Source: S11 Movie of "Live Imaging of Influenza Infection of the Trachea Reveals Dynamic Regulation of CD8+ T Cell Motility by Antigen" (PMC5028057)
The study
The authors set up the trachea of living, anaesthetised, ventilated mice as an imaging site and measure how CD8+ T cells move on different days of a primary influenza infection. C57BL/6 mice received spleen cells from OT-I GFP donors, whose CD8+ T cells recognise an ovalbumin peptide, and were then infected intranasally with influenza X31-OVA-I, which carries that peptide.

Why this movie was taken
It is the day 9 member of a set of 3D animations (days 6, 7, 8, 9 and 10) made to show the tissue from different angles, including from the side. Intravital multiphoton microscopy; green, transferred OT-I GFP CD8+ T cells; white, outer collagen sheath of the trachea (second harmonic signal, no stain). Single panel: a reconstructed volume in a gridded box, with the viewpoint rotating, so apparent shifts can come from the rotation. Whether recording time also advances during the rotation is not stated. No readable clock or scale value; frame interval not given.

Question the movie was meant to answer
On day 9 after infection, where do the T cells lie in depth relative to the outer collagen sheath, and what movement, if any, can be seen?

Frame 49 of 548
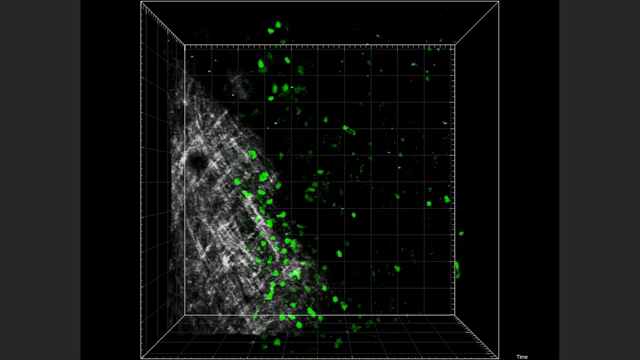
The system is the wall of a living mouse trachea at day 9 of influenza infection, with effector CD8+ T cells in the tissue. Influenza replicates mainly in the epithelium lining the lumen, while a collagen sheath wraps the outside of the tube; between them lie lamina propria and cartilage. In primary influenza generally, CD8+ T cells are primed in draining lymph nodes, multiply, enter the airway through blood vessels and kill infected cells that display viral peptide. Here the OT-I GFP cells can recognise the ovalbumin peptide carried by X31-OVA-I, and the experiment asks how deep they sit and whether they move.

Many OT-I cells are already present, so recruitment is well established. They crowd along one margin of the crisscrossed collagen fibres, and others lie scattered where no collagen is seen, many of them dim and perhaps deeper. The sheath probably curves out of the imaged volume there, so its edge need not be a true tissue border. Most cells are compact, with a few elongated or touching; one still view cannot separate slow or arrested cells from migrating ones. The round gap in the collagen may be a vessel passage, but no vessel is labelled. Overlap seen face-on does not establish depth; a side view is needed.

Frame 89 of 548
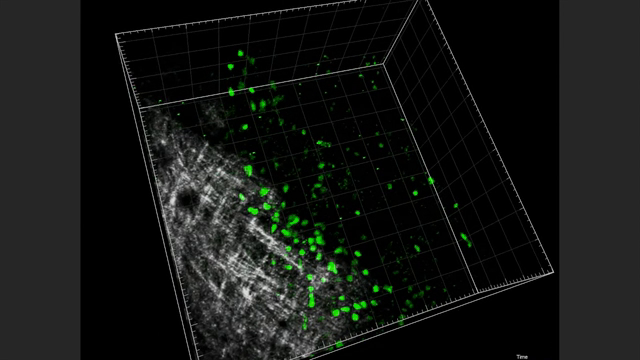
Many OT-I effector cells beside the sheath now appear to occupy a tissue layer separate from its brightest collagen, rather than threading among those fibres. As the view tilts, cells that had overlapped the long bright bundle slide off it together, leaving most of it bare. This is parallax from a difference in depth; T cells migrating individually would be unlikely to shift so coherently. The direction of tilt puts these cells on the viewer's side of the collagen. Because the second harmonic signal marks the outer sheath, that side is probably the inner wall, where lamina propria and infected epithelium would lie. The animation itself does not say which face we are viewing, but the captions of most face-on movies in the same study describe a viewpoint inside the trachea. A few cells still overlap collagen, so the separation is not yet shown for all.

Neighbouring cells keep their arrangement and shapes as the view turns. The turn shows a single recorded volume from new angles, so it tests neither migration nor arrest.

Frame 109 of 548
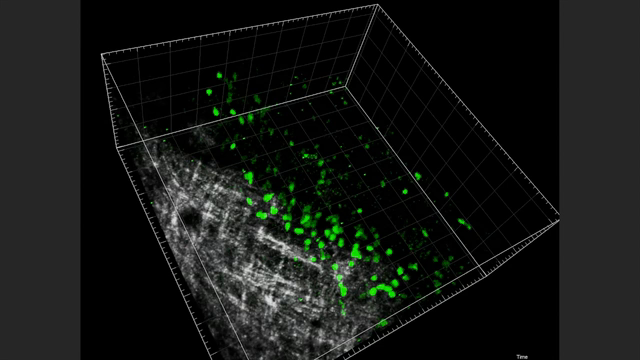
The OT-I effector cells next to the sheath look more like a population lying beside the dense collagen than one woven into it. As the tilt steepens, the group keeps moving off the long bright bundle, and a few cells that lay across it or just beyond it now sit along its edge. Their shift grows with the tilt, as a depth offset predicts, so the layering now extends to some of the cells left unresolved before. The short chain of cells near the bundle's end still overlies fainter collagen and could lie against or within it.

A row of cells farther along now looks joined into an arc, probably because the oblique view closes the gaps; it is not evidence of clustering. No cell changes neighbours or shape, as expected for one volume seen from a new angle.

The authors' captions to companion movies place day 9 just after viral clearance. In the mouse lung with another H1N1 strain, virus was likewise gone by day 8 (PMC3606384). Cells inside the sheath, if that is this layer, would therefore be close to epithelium that was recently infected, and may be surveying it more than killing.

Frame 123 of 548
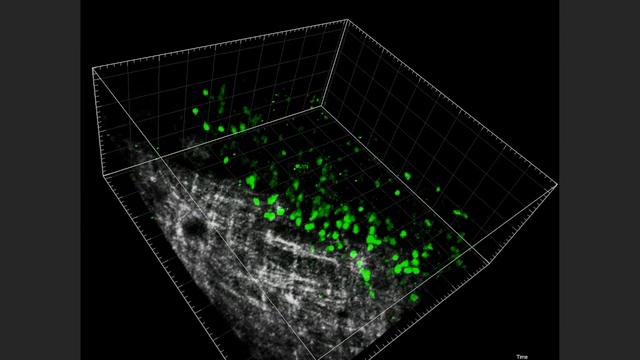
The OT-I effector population still reads as mostly a layer alongside the dense outer collagen, but a minority seems to lie at the sheath itself. As the view turns further, the main group slides farther off the long bright bundle, and cells that had lain along it separate from it, as the depth offset predicts. The short chain near the bundle's end behaves differently: it keeps its place against the patch of fainter collagen around it. Those cells therefore probably sit at nearly the depth of that collagen, pressed against it or among its fibres. A small, weak GFP spot farther into the sheath also stays with its surrounding fibres, though it may be only part of a cell.

The arc of joined cells now looks like a compact cluster, which foreshortening can explain without contact. Cells keep their shapes and neighbours, but this is still one recorded volume being turned, so neither migration nor arrest can be inferred. Which cells are luminal still needs a true side view.

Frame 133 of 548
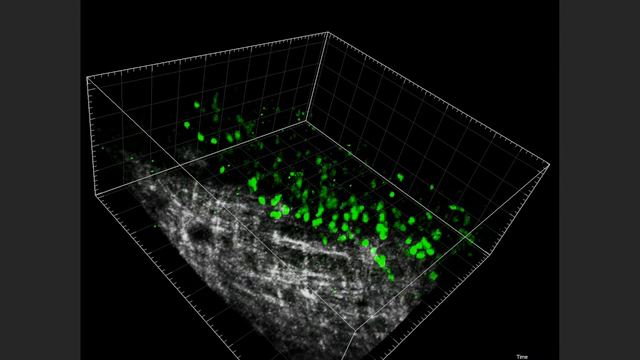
The OT-I effector cells keep the same two-part arrangement: most lie off the dense outer collagen, and a few remain at it. As the view turns lower, the main group opens a slightly wider gap from the long bright bundle, while the short chain and the weak spot farther into the sheath stay with their local fibres. One cell in the small group near the bundle's other end also keeps its overlap with a bright patch of collagen, so it is probably a second place where a T cell touches or enters the sheath.

Many cells, especially dim ones, now look drawn out in roughly one common direction. That is probably optical blurring along depth, exposed by the oblique view, rather than polarised migration. Neighbour relationships persist, so no independent movement is evident, but this does not demonstrate arrest.

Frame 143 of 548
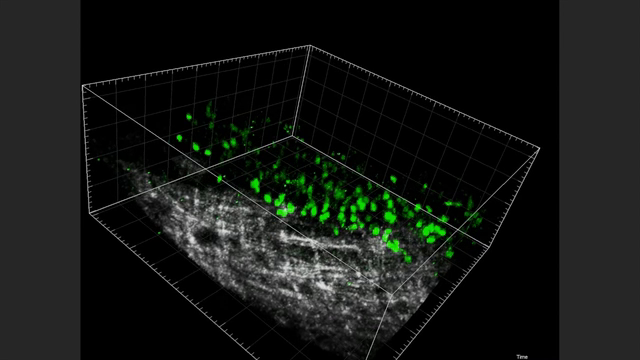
The OT-I effector cells do not visibly reorganise. Most still form a layer beside the dense outer collagen, with a few at its surface. Their band looks more tightly packed as the view drops, but neighbours keep their order and the far scattered cells close up with the rest. This is foreshortening, not cells converging on infected tissue.

The close contacts are only partly upheld. One cell in the group near the bundle's far end still overlaps its bright collagen patch, consistent with contact. The short chain, however, has edged slightly off the centre of its patch and shifted relative to the nearby bundle. My earlier reading that it lies at nearly the collagen's depth, perhaps among the fibres, is therefore less secure; it more probably rests on or just beside the sheath.

The chain's links hold, and no cell moves independently. Whether this layer is luminal, and whether its cells are arrested, remains open.

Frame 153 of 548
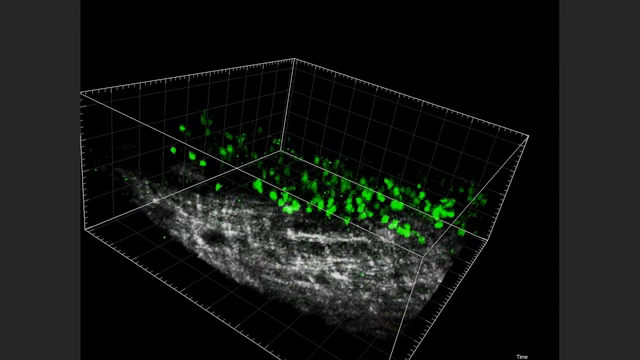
The OT-I effector cells remain a layered population beside the outer collagen, and the short chain now appears to belong mainly to that layer rather than lying within the sheath. As the view drops, the chain slides off the fainter collagen patch toward the main band while its links stay in order. This further weakens my earlier reading that it sat among those fibres.

Contact with collagen persists more locally. One cell in the group near the bundle's far end keeps its pale overlap, and a smaller pale spot travels with a cell in the chain. Both could be fibres touching those cells, though signal mixing between channels is possible. The weak GFP spot farther into the sheath also stays with its fibres.

The band thins and crowds smoothly with the tilt, and no cell overtakes a neighbour, so neither convergence on infected tissue nor independent migration is shown. Arrest and the luminal side remain unproven.

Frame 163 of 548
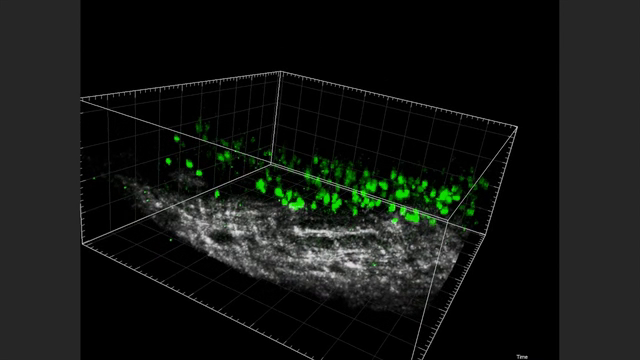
The OT-I effector cells hold their arrangement, and the lower view strengthens the case that the short chain belongs to the layer beside the sheath. The chain has risen off most of its faint collagen patch toward the main band, with its links in order. The cell at its near end keeps a small pale overlap, so contact may be limited to that one cell. The weak GFP spot among the sheath fibres still travels with them, which fits a cell or fragment within the sheath.

The brightest cells lie mostly nearest the collagen, while dimmer, more drawn-out ones lie farther away. If the trachea was imaged from outside, through the sheath, light loss with depth could explain this and would place the dim cells nearer the lumen. Weaker GFP expression would also make cells dim, so this remains a guess.

No neighbour exchange or independent migration is visible; arrest remains untested.

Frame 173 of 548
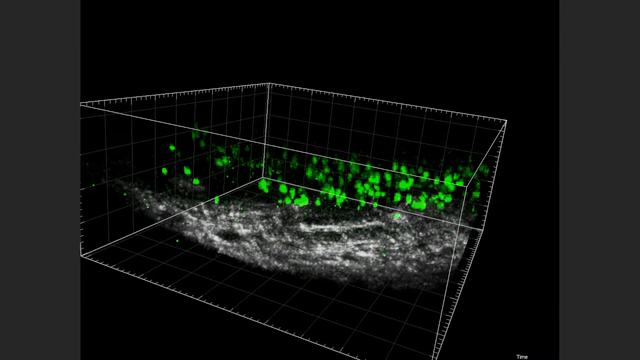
The OT-I effector cells are sorting more clearly by depth: nearly all lie in a layer several cells deep beside the outer sheath, with at least one cell at the collagen itself. As the view drops, the short chain comes apart. Its near-end cell, with the pale overlap, keeps its place among nearby fibres while its bright neighbours rise into the main band. My earlier reading of the chain as a linked unit was wrong; its members were at different depths and only appeared joined.

The near-end cell is therefore the best candidate for a T cell touching or embedded in the sheath. The pale overlap near the bundle's far end has largely faded, so contact there is now less secure. The weak GFP spot still stays with its fibres.

The separation follows the rotation smoothly, so it shows layering rather than a cell leaving its neighbours. Dim cells stretch along the depth axis, supporting optical blur. Migration, arrest and the luminal side remain unresolved.

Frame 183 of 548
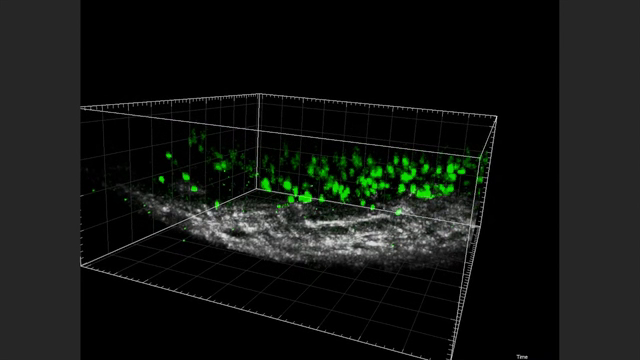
The OT-I effector cells now look more likely to lie on the luminal side of the trachea's outer sheath. Seen nearly edge-on, the collagen forms a curved band, rising toward the sparsely populated end, and the T cells occupy its concave side. A sheath around a tube is concave toward the lumen, so this supports placement inside it, in the tracheal wall, though perspective or distortion of the tissue could exaggerate the curve.

The layer has a ragged lower limit: most cells are stacked clear of the dense fibres, while its lowest members, including several of the scattered cells where the sheath rises, come close to the collagen surface. The near-end cell keeps its place on its small collagen rise, which strengthens the case for contact there, and the weak GFP spot stays with its fibres.

Cells keep their order as the view drops, and none visibly migrates independently; arrest remains untested. With no epithelial or viral label, contact with infected cells is also unknown.

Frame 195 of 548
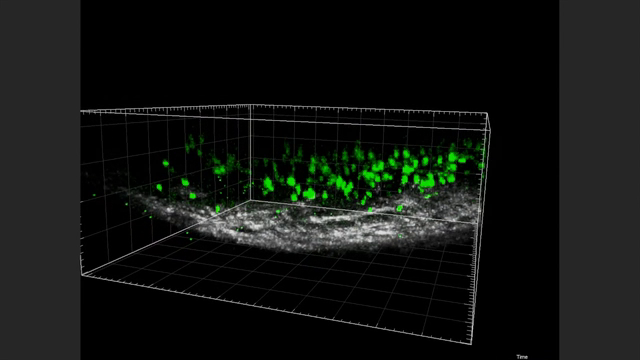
The OT-I effector cells are best described as filling a tissue layer several cells deep on the concave side of the outer sheath, with only a few at its surface. In this near-side view the collagen now rises at both ends, as expected for part of a tube wall, strengthening the case that these cells are on the luminal side. Several that overlapped collagen now stand clear, leaving a narrow, uneven gap.

The near-end cell still sits on its small rise, and a neighbour now overlaps the long bundle, making it a second contact candidate, though it may simply lie behind. The weak GFP spot remains within the sheath's thickness, but is too small to call a whole cell. A thin GFP streak now projects beneath the main group, but it is the dashed streak that lay by itself among the scattered cells face-on. It is well beyond the main group along the line of sight, so it says nothing about a cell flattened under the layer.

The farther cells remain dimmer, which fits imaging through the sheath. Cells keep their order because this is one recorded volume; arrest remains untested.

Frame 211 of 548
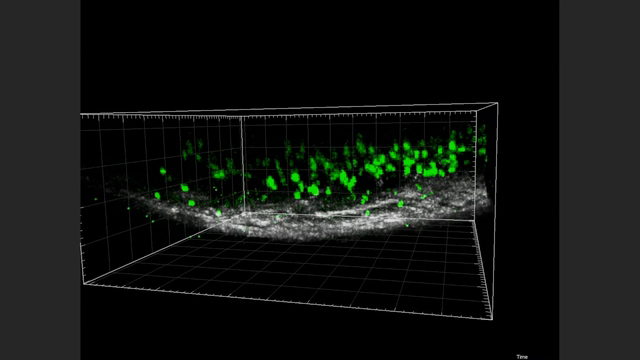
The OT-I effector cells keep their layered arrangement, and the nearly level view gives the clearest depth reading so far. The outer sheath narrows to a thin curved band, with most T cells stacked on its concave, probably luminal, side. The layer's lower limit rises with the sheath, so the cells appear to follow the wall's curvature, which fits residence within the wall tissue. A dark, uneven gap separates most of them from the collagen.

The contacts need revising. The larger cell at the end of the long bundle keeps its overlap and remains the best contact candidate. Its neighbour slips to the outer side of the bundle while staying within the sheath's side-on thickness, so it may lie among the fibres, although curvature along the line of sight could mislead. The weak GFP spot I placed within the sheath now emerges at its outer margin. The isolated streak breaks into small pieces from this angle, which fits debris or fragments better than a cell.

All these shifts are smooth and follow the rotation, so neither migration nor arrest is shown.

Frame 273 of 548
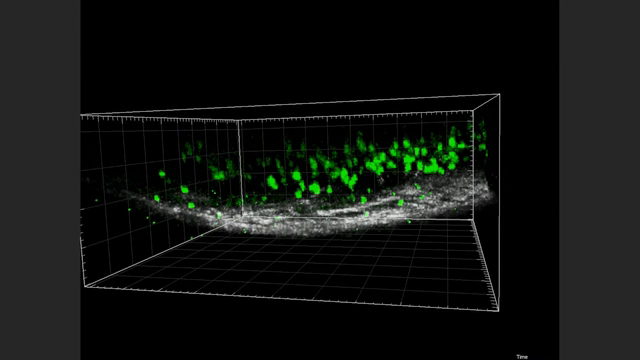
The OT-I effector cells hold their depth arrangement, with most still stacked on the concave, probably luminal, side of the sheath and a gap between them and the dense collagen. The view flattens slightly and then turns back, and the cells retrace their positions in the same order and shapes. This is what one recorded volume does when the viewpoint reverses. The cells' stillness is therefore not arrest, and the apparent shifts were not migration.

The sheath-associated minority looks a little firmer. The neighbour below the long bundle stays within the sheath's side-on thickness and takes on a pale collagen overlay at the flattest angle, so it may be embedded, although curvature along the line of sight could still mislead. The larger cell at the bundle's end keeps its overlap. Tiny GFP specks at the outer margin are too small to count as T cells.

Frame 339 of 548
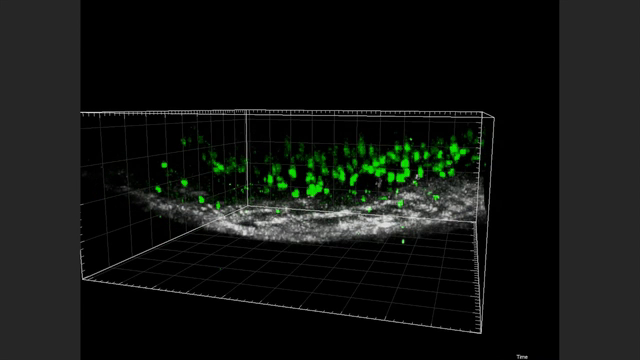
The OT-I effector cells now show the first rearrangement that rotation cannot explain, because recording time begins to advance. The view stops turning at about frame 322, and from frame 324 the tissue changes in four discrete steps, each a new volume. A clock on the companion face-on movie of the same recording gives about 76 s per volume, so these steps cover roughly 5 min. In that time bright cells in the main band change shape and spacing, and new groupings form along its lower edge. This fits individual T cells migrating within the wall, perhaps searching for antigen. The sheath also shifts slightly, so tissue motion contributes, but a uniform drift would not alter the spacing between neighbours.

The population stays on the concave, probably luminal, side, so any movement is mainly within the layer. The larger cell at the long bundle barely shifts, suggesting slow movement or retention at collagen. Its smaller neighbour keeps its place but dims and changes outline, so whether it is embedded stays unsure. A GFP speck newly visible outside the sheath lasts one volume and is too small to show a T cell crossing it.

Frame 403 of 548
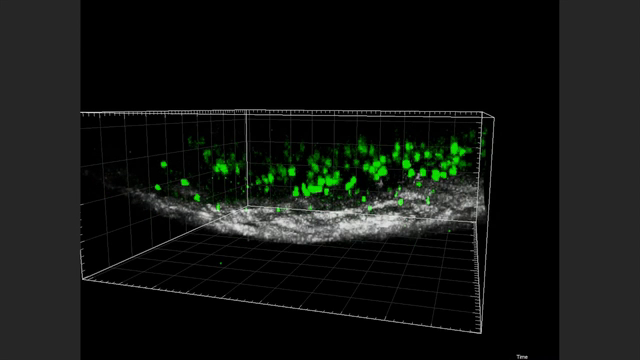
The OT-I effector cells are moving individually within their layer, while others stay put. The view is now fixed, so rotation is excluded, and about 18 min of recording pass. In the main band, bright cells shift by roughly a cell diameter or more, a crowded group toward the higher end of the sheath loosens, and cells regroup along the lower edge. The larger cell at the long bundle and several scattered cells near the rising collagen barely move, so whole-tissue drift cannot explain this. The tissue does drift a little: the sheath rises by about half a cell diameter and settles back, and the T cells shift with it.

The layer keeps its depth relative to the sheath, with no net advance toward the sheath or lumen, which fits local searching. The stationary cells may be held by collagen or by antigen; neither is tested.

The smaller neighbour on the bundle vanishes for about five volumes, around 6 min, and then a cell is back in the same place. It may have left and returned, been replaced, or dimmed while the tissue shifted. GFP specks outside the sheath appear briefly at unrelated places, which fits noise or debris rather than T cells crossing it.

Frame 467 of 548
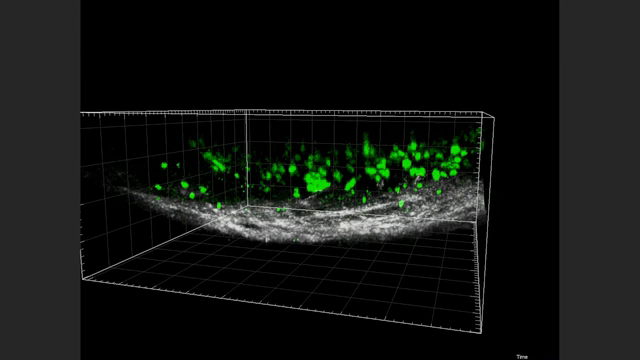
The OT-I effector cells keep rearranging locally within their layer, and over these 18 min the clearest new event is an apparent gathering at the lower edge of the main band. Bright cells there first shift and separate repeatedly, then draw into one compact cluster by the end of the interval. The neighbours on either side, a compact cell and a slanted elongated one, barely move, so tissue drift cannot explain it.

The companion face-on movie of the same volumes shows that the cluster is only partly real. About three cells touch near the far end of the long bundle, around one that has stayed there, and a newcomer probably joined from along the bundle. The rest form a separate chain roughly 40 µm away that lies behind them in this view. Two or three cells may be meeting at an antigen-presenting cell or leftover antigen, but neither is labelled and chance crossing remains possible.

Motility is mixed: the larger cell at the long bundle and most scattered cells near the rising sheath stay put, while the population does not change depth. The smaller neighbour on the bundle holds its place for a further 10 min or so and is then lost between two volumes (about frame 438). It may have moved away or died, since another small body appears briefly just inside the bundle, but the two cannot be linked.

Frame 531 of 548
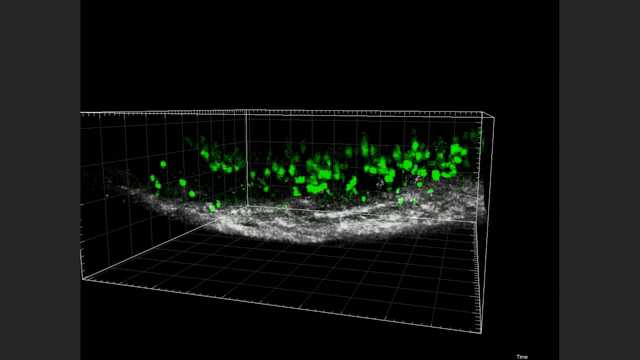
The OT-I effector cells keep migrating locally within their layer for a further 18 min, and the gathering at its lower edge proves to be dynamic. The compact cluster changes outline repeatedly, drawing out and tightening again, then opens by the end into a flattened lower group with separate bright cells above it. Its core lasts: in the companion face-on movie one cell at the far end of the long bundle stays put while others come and go beside it, and more distant cells drift in and out of the line of sight. Brief contacts around an antigen source could produce this, as could crowding; antigen is not labelled.

Elsewhere, a slanted group toward the sparsely populated end spreads into a row. The elongated neighbour beside the cluster, the larger cell at the long bundle and several scattered cells hardly move, so motility remains mixed.

The rising sheath is not static, however. A bright body settles beside the outermost scattered cell and remains there. Another shows up beside a stationary cell at the collagen for the last three volumes, about 3 min, with a pale overlap that suggests fibre contact. A small GFP body also takes up a place beside the larger bundle cell and stays. These few cells visit or stop at the sheath, while the population shows no net shift in depth, which favours local searching on the probably luminal side.

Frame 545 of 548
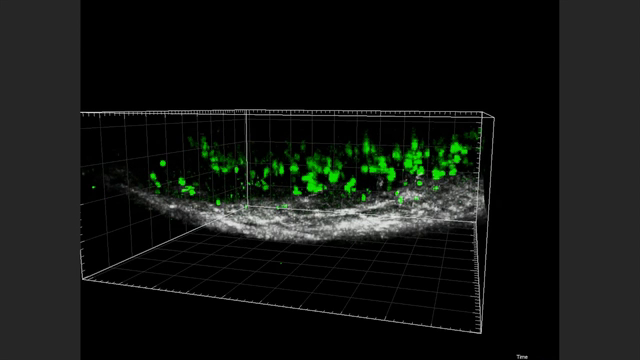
The OT-I effector cells keep rearranging within their layer to the end, about 4 min later. At its lower edge, the flattened group rounds up and then merges in this view with the bright cell above and to one side of it, while the cell on the other side moves away and opens a gap. The core holds its place as its neighbours change, which fits brief contacts around an antigen source, although overlap along the line of sight could mimic the joining. Near the higher end of the sheath, cells also tighten into a column.

The second bright body at the collagen of the rising sheath is gone by the next volume, so its stay was a short visit of a few minutes. In the same step a new body appears between other stationary cells there, too far away to be sure it is the same cell. In the last volume thin streaks replace it while the neighbours on either side remain compact, which fits a cell moving during the scan better than movement of the whole tissue. The body that settled beside the outermost scattered cell is still there. A tiny GFP speck outside the sheath stays put and then fades, which does not fit a crossing T cell.

Overall, most day 9 cells lie on the concave, probably luminal, side, a minority close to the collagen. Motility is mixed and local, without net depth change; antigen contact remains unknown.

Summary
In primary influenza, effector CD8+ T cells leave the blood, enter the airway wall and seek cells displaying viral peptide. The authors' companion captions place day 9 just after viral clearance, yet many OT-I GFP cells still occupy the tracheal wall. Face-on (frame 49), they overlap the collagen sheath. As the view tilts (frames 89–173), most slide off it in order, revealing a separate layer. Near-side views (frames 183–211) place a population several cells deep on the sheath's concave, probably luminal, side, with a minority close to the collagen.

The whole rotation, to about frame 322, shows one recorded volume, so it tests neither migration nor arrest. From frame 324 time advances through 49 further volumes. A clock on the companion face-on movie (S5), which shows the same recording, gives about 76 s per volume, or 62 min in all. Cells in the main band shift and regroup while others hardly move. A group at the band's lower edge seems to gather by frame 467, partly opens by frame 531 and merges with a neighbour by frame 545. The population keeps its distance from the sheath, although both drift slightly together.

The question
The movie answers the depth question fairly clearly and the movement question partly. Most T cells lie in a layer beside the outer sheath, often separated from it by an uneven gap, with few at the collagen; frames 183–211 and 339–545 show this best. The luminal side is inferred from the sheath's curve and the dimming of farther cells, and fits companion captions that describe the face-on view as from inside the trachea; no epithelium is labelled. The larger cell at the end of the long bundle is the best contact candidate. A smaller neighbour on the bundle disappears for about 6 min, reappears in the same place and is finally lost at about frame 438.

Movement is local and mixed (frames 339–545). In the face-on companion, of 83 GFP spots detected in the first volume, 21 could be followed through all 50, and each of those ended within about a cell diameter (12 µm) of its start. The others moved, overlapped or dimmed too much to follow, so this is not a measure of the whole population. For comparison, T cells in the lung after influenza averaged about 10 µm/min on day 8 (PMC3606384). Nothing shows T cells crossing the sheath.

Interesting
1. A gap with few T cells separates most of the layer from the dense collagen (frames 211–545). In the authors' day 7 movie (S1), stained blood vessels lie between T cells and sheath, so a vessel layer could fill it here; cartilage or sparse connective tissue are alternatives. I am fairly sure of the gap, unsure of its cause. Labelling vessels, cartilage and epithelium on day 9 would show which tissue fills it.

2. The lower-edge cluster (frames 467–545) is partly a projection. Face-on, about three cells touch near the far end of the long bundle while a separate chain lies roughly 40 µm away along the line of sight. One core cell stays there throughout the recording as neighbours change. It may be held at remaining antigen or an antigen-presenting cell, or be retained by tissue. My confidence in the core is fair, in the cause low. Tracking in three dimensions with labelled dendritic cells, and comparing T cells of another specificity, would test it.

3. Several cells near the collagen hardly move for an hour while others come and go beside them (frames 339–545). Stationary cells also occur within the main band, so collagen alone need not hold them; antigen, adhesion or cell death are possible. The integrin CD49a is needed to retain memory T cells after influenza, but it binds collagen IV (PMC5065200), which a second harmonic signal does not show. Drift-corrected tracking by distance from the sheath, with CD49a blockade and a death marker, would separate these.

